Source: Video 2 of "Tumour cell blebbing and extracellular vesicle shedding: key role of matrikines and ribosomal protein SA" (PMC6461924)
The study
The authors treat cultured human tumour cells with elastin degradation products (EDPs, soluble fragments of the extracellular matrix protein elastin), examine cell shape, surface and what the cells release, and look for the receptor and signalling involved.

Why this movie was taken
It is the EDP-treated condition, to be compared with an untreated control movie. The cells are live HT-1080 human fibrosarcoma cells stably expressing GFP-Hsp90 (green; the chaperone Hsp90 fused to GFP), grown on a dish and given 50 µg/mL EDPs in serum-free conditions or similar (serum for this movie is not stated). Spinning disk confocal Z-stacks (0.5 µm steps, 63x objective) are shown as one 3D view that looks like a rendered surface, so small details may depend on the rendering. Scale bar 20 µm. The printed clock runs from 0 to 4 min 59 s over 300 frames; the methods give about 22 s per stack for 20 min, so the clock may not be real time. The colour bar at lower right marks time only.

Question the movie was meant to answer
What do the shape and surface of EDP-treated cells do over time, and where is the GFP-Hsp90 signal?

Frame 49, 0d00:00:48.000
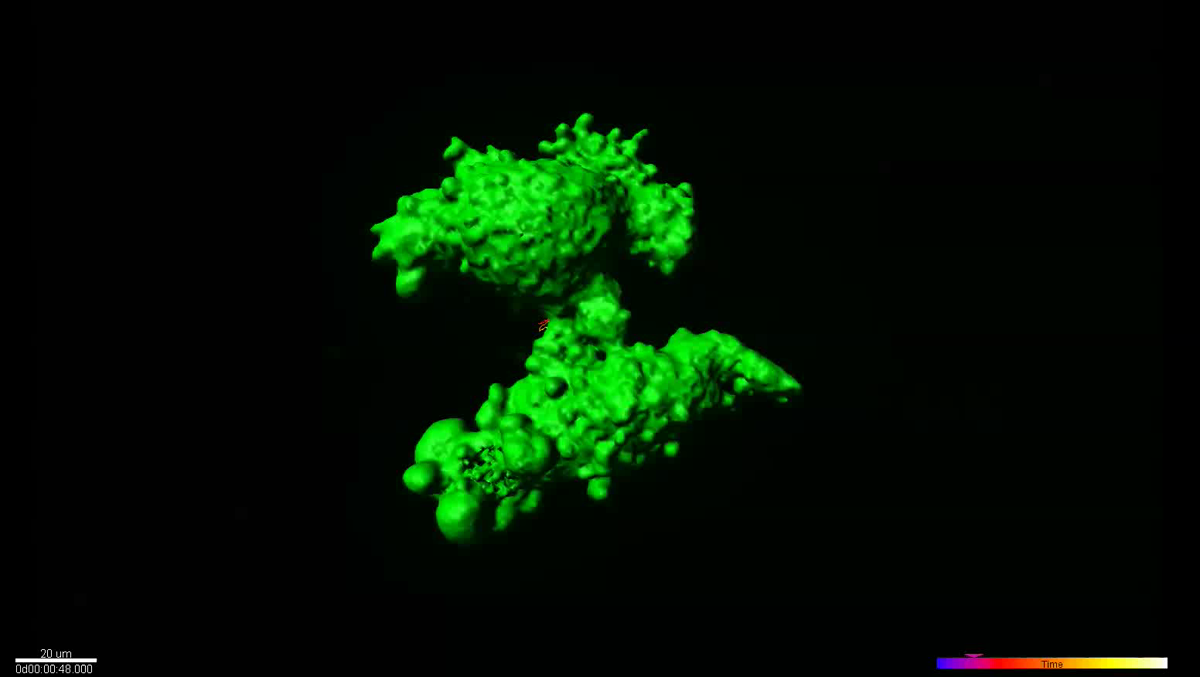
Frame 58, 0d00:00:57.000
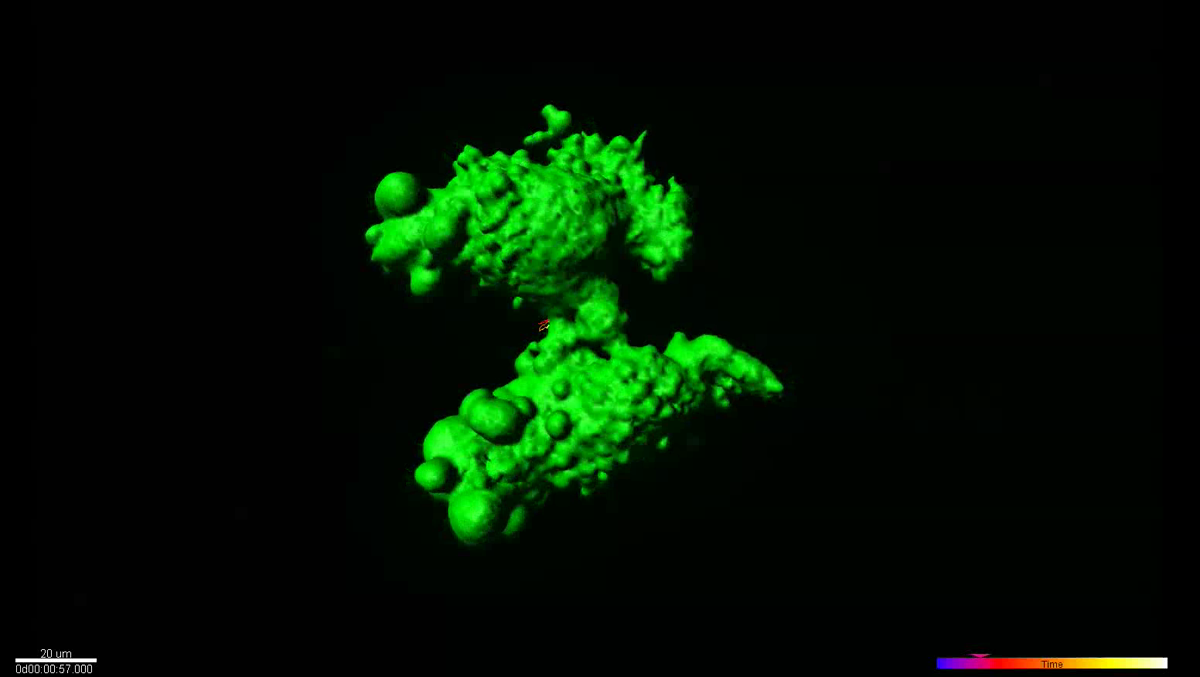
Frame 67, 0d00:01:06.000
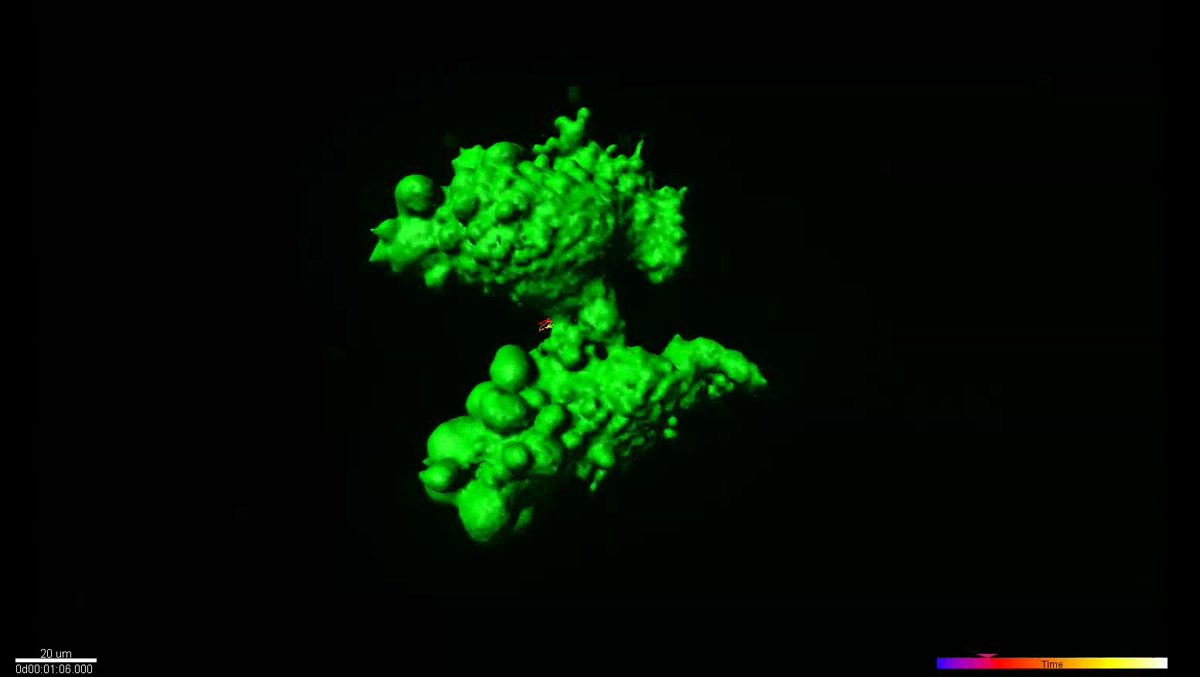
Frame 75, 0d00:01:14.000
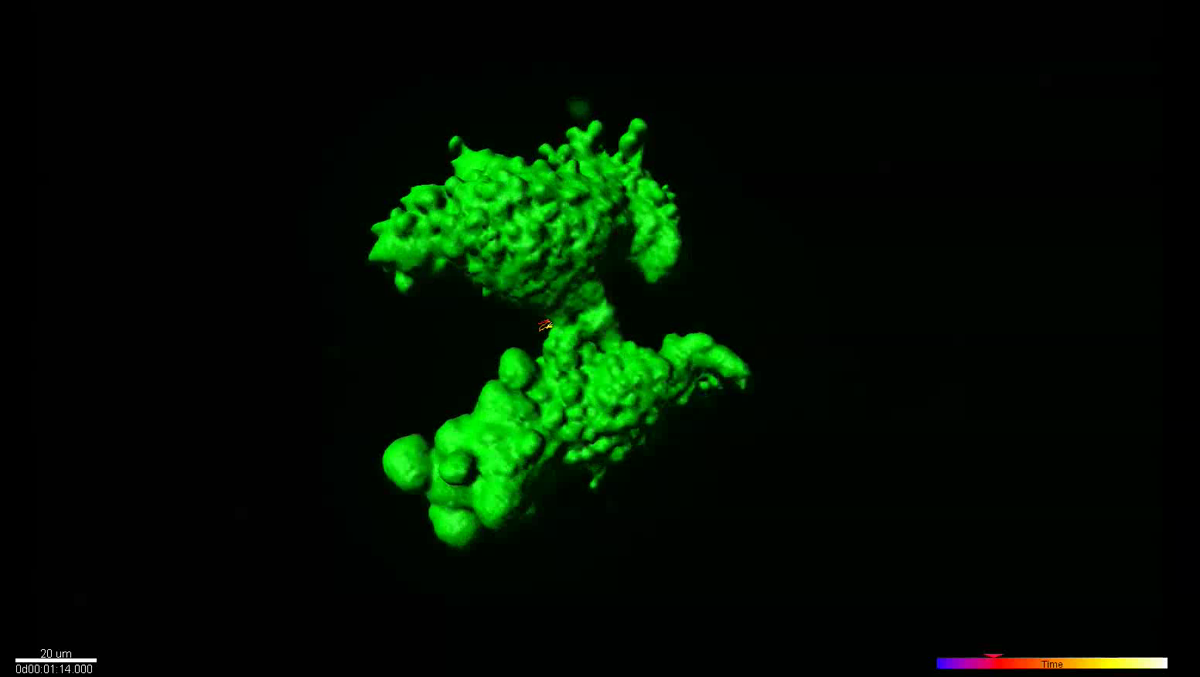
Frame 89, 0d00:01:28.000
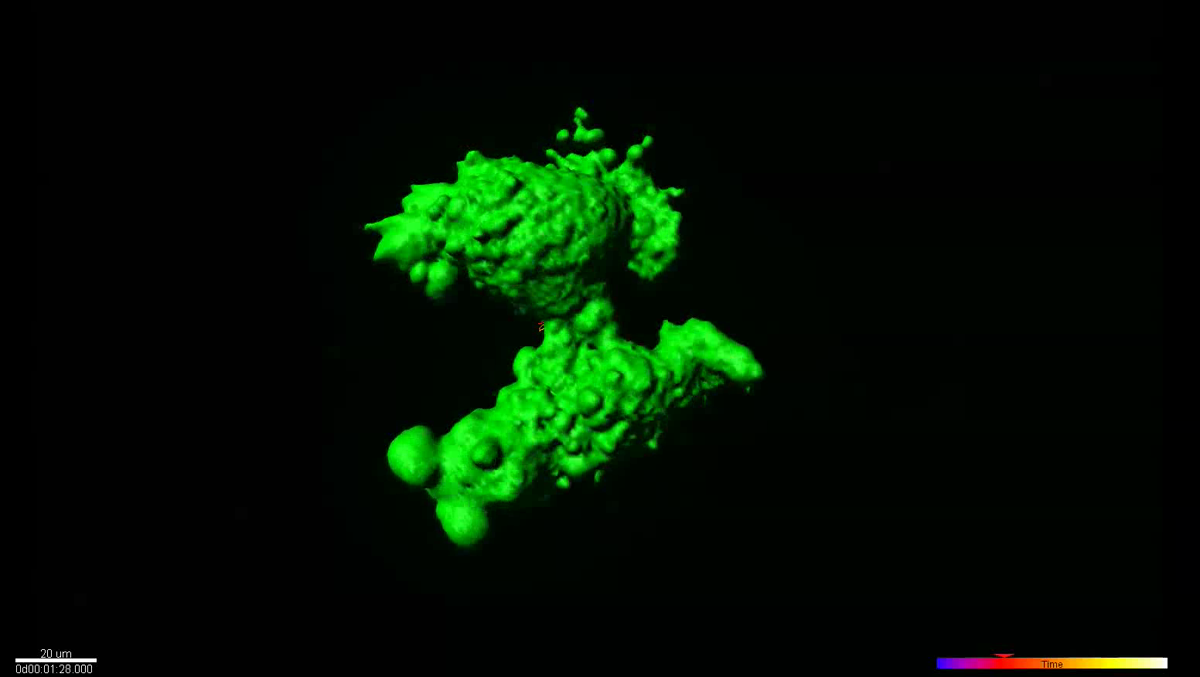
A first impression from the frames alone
A GFP-Hsp90-poor gap opens three times at the same end of the cell, each time during a burst of large blebs. Frames: pits open around frames 43-52, a gap more than 10 µm wide runs from about 146 to 197, and another runs from about 248 to the end. Each lies among swelling blebs. The first two largely close as neighbouring bulges subside; the third has narrowed by frame 300. Bright signal around it argues against general lysis. Established: a freely diffusing cytosolic chaperone should fill any bleb open to the cytosol, so a recurring local deficit is unexpected. Inference: water or ion influx may dilute one compartment locally, a transient vacuole may swell and collapse there, or a brief membrane breach may be repaired. A layer thin enough to fall below the surface threshold would look the same.

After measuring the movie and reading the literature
Dark gaps reopen at a blebbing cell's end
In one of two tumour cells in a single recording with elastin fragments, a ragged dark gap in the rendered fluorescent surface opened three times near the same end among large blebs; its cause is untested, and a covering of bright cytoplasm too thin to be drawn is the most ordinary explanation.

The cause of these gaps is untested: no raw optical sections of this cell are available, and rendered movies cannot show whether GFP-Hsp90 is absent or only too weak to be drawn.

What is seen is three episodes in one of two cells in one recording. Ragged pits appear between swelling blebs at frames 43-55, a wide gap lasts from about 143 to 195, and a third runs from about 244 to the end. Core-dark area at the blunt end averages 292 and 140 px in the windows of the last two, against 0.8 px in the quiet interval 200-240. The upper cell stays at 20-33 px in those windows, and the single control cell never exceeds 72 px. The first episode averages only 7 px and rests on the eye. The measure also fires on shaded clefts, up to 567 px elsewhere in the lower cell and 301 px in the upper cell, so it is not specific.

Video B matches the main movie frame by frame (r = 0.73 at lag 0): it is the same cell from the side. By eye it shows the gaps on the upper slope of the tapered end, lower than the top of the cell. The automatic measure fails to follow them there. Video B argues against an accident of viewing angle but is no replicate. None of four independent movies repeats the gap.

Two parts of the first description change. The first gap is gone by frame 58 while the end swells to frame 73, and large blebs at 66-110 come without a ragged gap. The size is unsafe too: 13 µm by the movie bar, 4 µm by the bar of Fig. 1e.

I infer threshold dropout as the most ordinary cause. The edges break into islands, and the floor of the second gap is a little brighter than background (18 against 5-8), although the third is nearer background (9.8). GFP-poor vacuoles exist in Video F and small lasting pits in the untreated cell. Point sampling did not support the nucleus as the poor space, and no space is visible beneath the closed roof at 200-240. A vacuole that really swells and collapses is the best rival. Dilution and breach are less likely, because blebs are drawn solid and the cell stays active.

In the text passages and Figs 1-3 the paper reports blebs with Hsp90, not the gaps; Figs 4-6 and supplementary figures were not opened. The nearest paper opened models giant vacuoles as inward blebs; others treat cytoplasm inside blebs. Only the description in one cell is new, and interest is low until raw sections are examined.

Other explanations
1. A vacuole or inward bleb that truly swells and collapses: about 22%. For: return to the same end, rounded outline in episodes 2 and 3, an arch over an opening in Video B frames 272-285. Against: no closed vacuole wall seen, no fluid-phase or membrane marker, not with every bleb burst.
2. A pit of outside medium between blebs (surface folding plus shading): about 8%. For: the dark measure also fires on shade between blebs; Video B shows open cups at 153 and 249. Against: ragged edges, unlike other clefts here.
3. Local dilution by water or ion entry: about 7%. For: fluid entry into blebs is reported in other cells. Against: the gap lies between blebs, while the expanding blebs are drawn solid.
4. Membrane breach and repair: about 3%. Against: the cell stays bright and goes on blebbing; dye entry not tested.
5. Clipping at the top of the stack: very unlikely; other parts of the same cell stand higher, and clipped tops look flat in Video 4, though that is another rendering.

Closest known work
Nearest opened: PMC9944300 (passages), a model of giant vacuoles as inward blebs that grow and collapse over minutes under a pressure drop in endothelium. Same: transient fluid-filled space, by hypothesis only. Different: cell, cause, no outward bleb bursts.
PMC7817837 (passages): expanding blebs of DLD1 cells have more fluid, high-calcium cytoplasm; the difference is inside blebs, not a void between them.
PMC13083957 (passages): CaMKII complexes in expanding blebs draw in fluid; again inside blebs.
PMC10778383 (search abstract only): induced blebbing in HT1080 cells tied to vimentin; no such gap in the abstract.
Left as new: only the description that a rendered GFP-Hsp90 gap recurs at one end of one blebbing cell; no new mechanism is shown.

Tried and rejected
Dark-pixel area as a sole measure: it also counts shade between blebs (main movie and Video B), and in Video B it does not follow the gaps. End-area cross-correlation with Video B gave an apparent lag (script then stopped for memory); frame-difference matching gave a clear lag of 0. First nuclear sampling in Video F hit wrong spots; repeated in a check, still crude. Repeated or spliced frames: no zero differences or large jumps in a check, only small regular spikes. Stack clipping made unlikely by the side view. Bleaching could not be measured because shaded rendering does not preserve intensity, and my earlier remark that later gaps are larger was wrong for the third gap and is withdrawn.

